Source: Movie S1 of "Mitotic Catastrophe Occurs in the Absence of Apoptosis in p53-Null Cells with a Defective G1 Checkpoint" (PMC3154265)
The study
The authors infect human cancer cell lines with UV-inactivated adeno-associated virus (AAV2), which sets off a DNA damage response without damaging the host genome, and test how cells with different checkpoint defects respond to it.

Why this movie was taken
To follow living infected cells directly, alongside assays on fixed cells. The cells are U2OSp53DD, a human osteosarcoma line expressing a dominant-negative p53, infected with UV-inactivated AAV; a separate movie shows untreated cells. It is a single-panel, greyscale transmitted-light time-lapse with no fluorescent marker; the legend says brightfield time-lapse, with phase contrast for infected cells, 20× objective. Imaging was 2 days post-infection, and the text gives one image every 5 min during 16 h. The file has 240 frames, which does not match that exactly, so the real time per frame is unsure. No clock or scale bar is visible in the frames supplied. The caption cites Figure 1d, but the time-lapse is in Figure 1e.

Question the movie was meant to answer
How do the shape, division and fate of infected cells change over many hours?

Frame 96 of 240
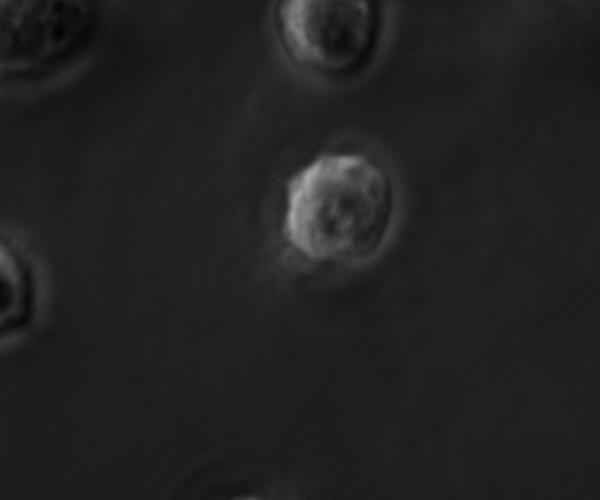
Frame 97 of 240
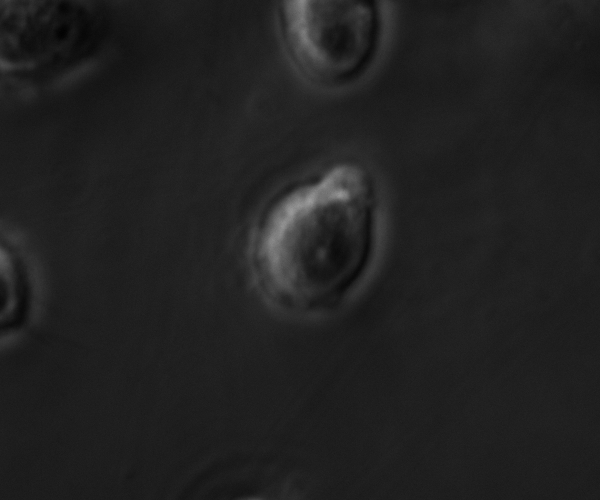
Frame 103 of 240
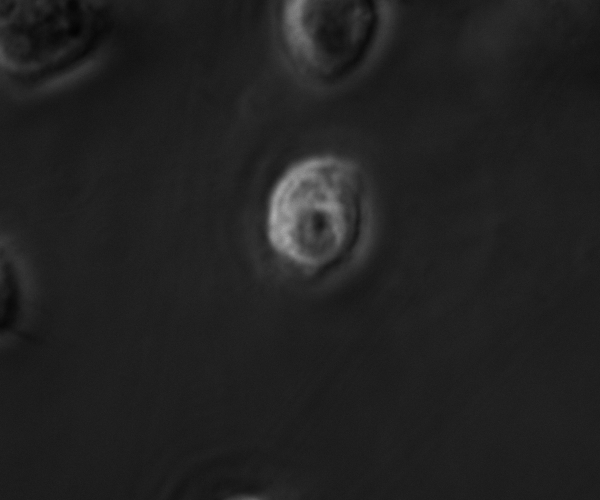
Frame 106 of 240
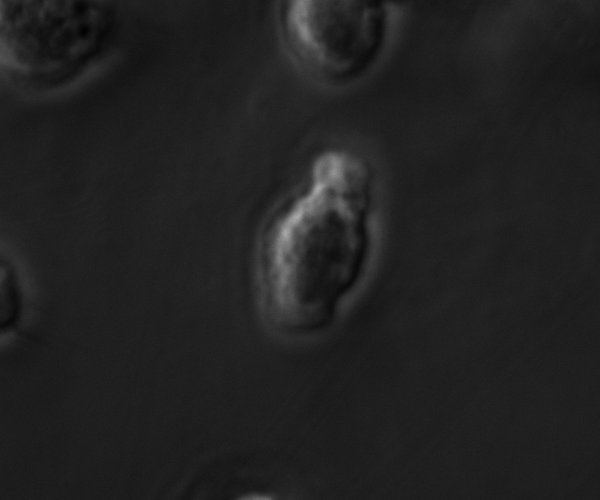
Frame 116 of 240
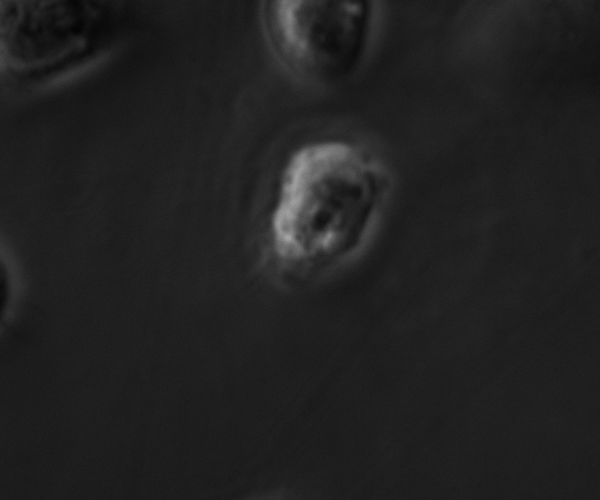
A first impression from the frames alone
An undivided round cell rocks end to end every two to three frames for about forty frames. Seen: the body alternates between compact forms (96, 103, 110, 121) and stretched forms (97, 106, 117, 120, 123), with its contents displaced toward one end and then the other, while neighbours barely move. Waists form and vanish, so no division follows. Established: cortical actomyosin imbalance can drive shape oscillations in other cells, notably when cytokinesis is disturbed. Inference: a contractile oscillator runs in a cell that should be dividing or dying, and must be fuelled for hours. The true period is uncertain because it lies near the sampling limit and could be an alias of a faster beat.

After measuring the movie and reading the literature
Doomed dividing cell heaves back and forth
One infected cancer cell that rounds up but never divides repeatedly stretches and contracts along one axis for about forty frames before going still; the paper already describes this tugging, and whether it has a true beat could not be shown at this frame rate.

Two things could not be shown. The regular beat is not secure: against the strictest null tried, p=0.089. The cause is untested, because the movie has no label and no inhibitor. Everything below rests on 1 of 1 infected cells fully in view.

What is seen is clear. The cell rounds at about frame 49, stays nearly still for some twenty-five frames, and then heaves. Viewed frame by frame, it alternates between a compact ball and a stretched, pear-like or waisted body and never divides. Mean change in length between frames is 27 px in 94-134, against 3 px just after rounding and 0.5 px at the end. The motion grows from about frame 76, peaks near 101-105 and has gone by about 176. Stretched forms share one axis (axial R about 0.9). At first mainly the lower end moves, later both. Background shift is at most 0.3 px and a neighbour's texture does not follow the cell's length, so drift and focus are excluded.

Is it a beat? Fifteen length peaks come every 2-3 frames, more evenly than in shuffled data and only in this segment. But the whole-segment spectral peak for length is not significant (p=0.106), only 2 of 15 sliding windows are, and autoregressive surrogates give 0.014 or 0.089. A simulated faster oscillator passes the same test by aliasing. Time per frame is unsettled too. After frame 135 the motion becomes blebbing in several directions.

The likeliest cause, by inference, is RhoA/myosin contraction of a mitotic cortex not evenly restrained by a normal spindle. Mitotic cells without microtubules contract for hours this way, though at random places (PMC2705188), and relaxing one pole makes dividing cells rock (PMC8654997). The authors instead propose pulling by extra spindle poles; the two may act together. The one untreated cell in Movie S2 looks round and splits once, a by-eye contrast.

The source paper already describes cells 'repeatedly distorted by internal forces' and contents 'tugged repeatedly back and forth', and Figure 1e shows alternating stretched and round panels. I did not find there the gradual onset, fixed axis, intervals or a cortical mechanism. The finding is real, essentially reported and of a known kind. The next step is imaging every few seconds with myosin and spindle labels, with and without a ROCK inhibitor, in many cells.

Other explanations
1. The authors' account: pulling by extra spindle poles. For: multipolar spindles in fixed cells; nocodazole lowers micronucleation (Figure S1). Against: S1 counts micronuclei, not this motion; microtubule loss increases contraction in PMC2705188. Sole driver about 15%; as a contributor it is not excluded.

2. Repeated failed cytokinesis or spindle rocking. For: transient waists (99, 106, 108, 119), fixed axis; septin, anillin or ECT2 loss gives violent blebbing and spindle rocking (cited in PMC4444126). Against: no lasting furrow, no visible chromosome separation. Overlaps the best explanation; about 30% as its trigger.

3. Irregular death-associated blebbing without a beat. For: frames 135-174 are multidirectional blebbing, then stillness; the weak rhythm tests in 94-134. Against for 94-134: whole-body stretch on one axis. About 20% for 94-134, likely for 135-174.

4. Alias of a faster beat. A simulated oscillator of period 0.72 frame with up to 10% jitter passes the same test; at 20% it does not. About 60% that real motion is faster than two frames (inference).

5. Drift, focus, splicing or medium flow: below 3%.

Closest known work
Nearest: PMC3154265 (source, opened): same movie and event, repeated distortion and back-and-forth tugging; no timing, axis or rhythm found; blames spindle poles. What is left as new is only the measured time course, fixed axis and a suggestive interval, in one cell.

PMC2705188 (opened): nearest independent paper and mechanism. Prometaphase-arrested NIH3T3 and DT40 cells contract vigorously for hours, dependent on RhoA/ROCK/Ect2 and proteolysis; spindle movement can induce contraction without drugs. Differs: nocodazole, multiple random places rather than one axis, no virus.

PMC8654997 (opened): relaxing one pole in cytokinesis gives shape oscillation with chromosomes moving back and forth, as Sedzinski et al. (cited there) had shown. Differs: late mitosis, deliberate local perturbation.

PMC4444126 (opened): electric fields cause violent contractions and blebbing near metaphase exit in HeLa; cites septin, anillin and ECT2 loss giving spindle rocking. Differs: cause and timing.

Not opened: Paluch et al. 2005 and Pletjushkina et al. 2001, seen only as references in PMC2705188; a last search for the former was refused because no searches were left. The source's reference 29, which it cites for similar movies, was searched for and not found.

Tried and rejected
Drift, focus and duplicate frames: rejected. Constant-interval match of Figure 1e to the movie: failed. Rhythm outside 94-134: none (75-93 p=0.74; 135-172 p=0.51). A single stable period: apparent values run from about 2.0 to 2.7 frames for length, with mostly weak windows (2 of 15 at p<0.05). Rhythm beyond simple memory: not secure (VAR1 p=0.089). A second heaving infected cell: the upper neighbour has changing bright contents in frames 5-35 but is cut off and out of focus. Cell area: mask unreliable (jump near frame 200). Needed but impossible here: fast imaging, myosin/DNA/tubulin labels, inhibitors, more infected cells.

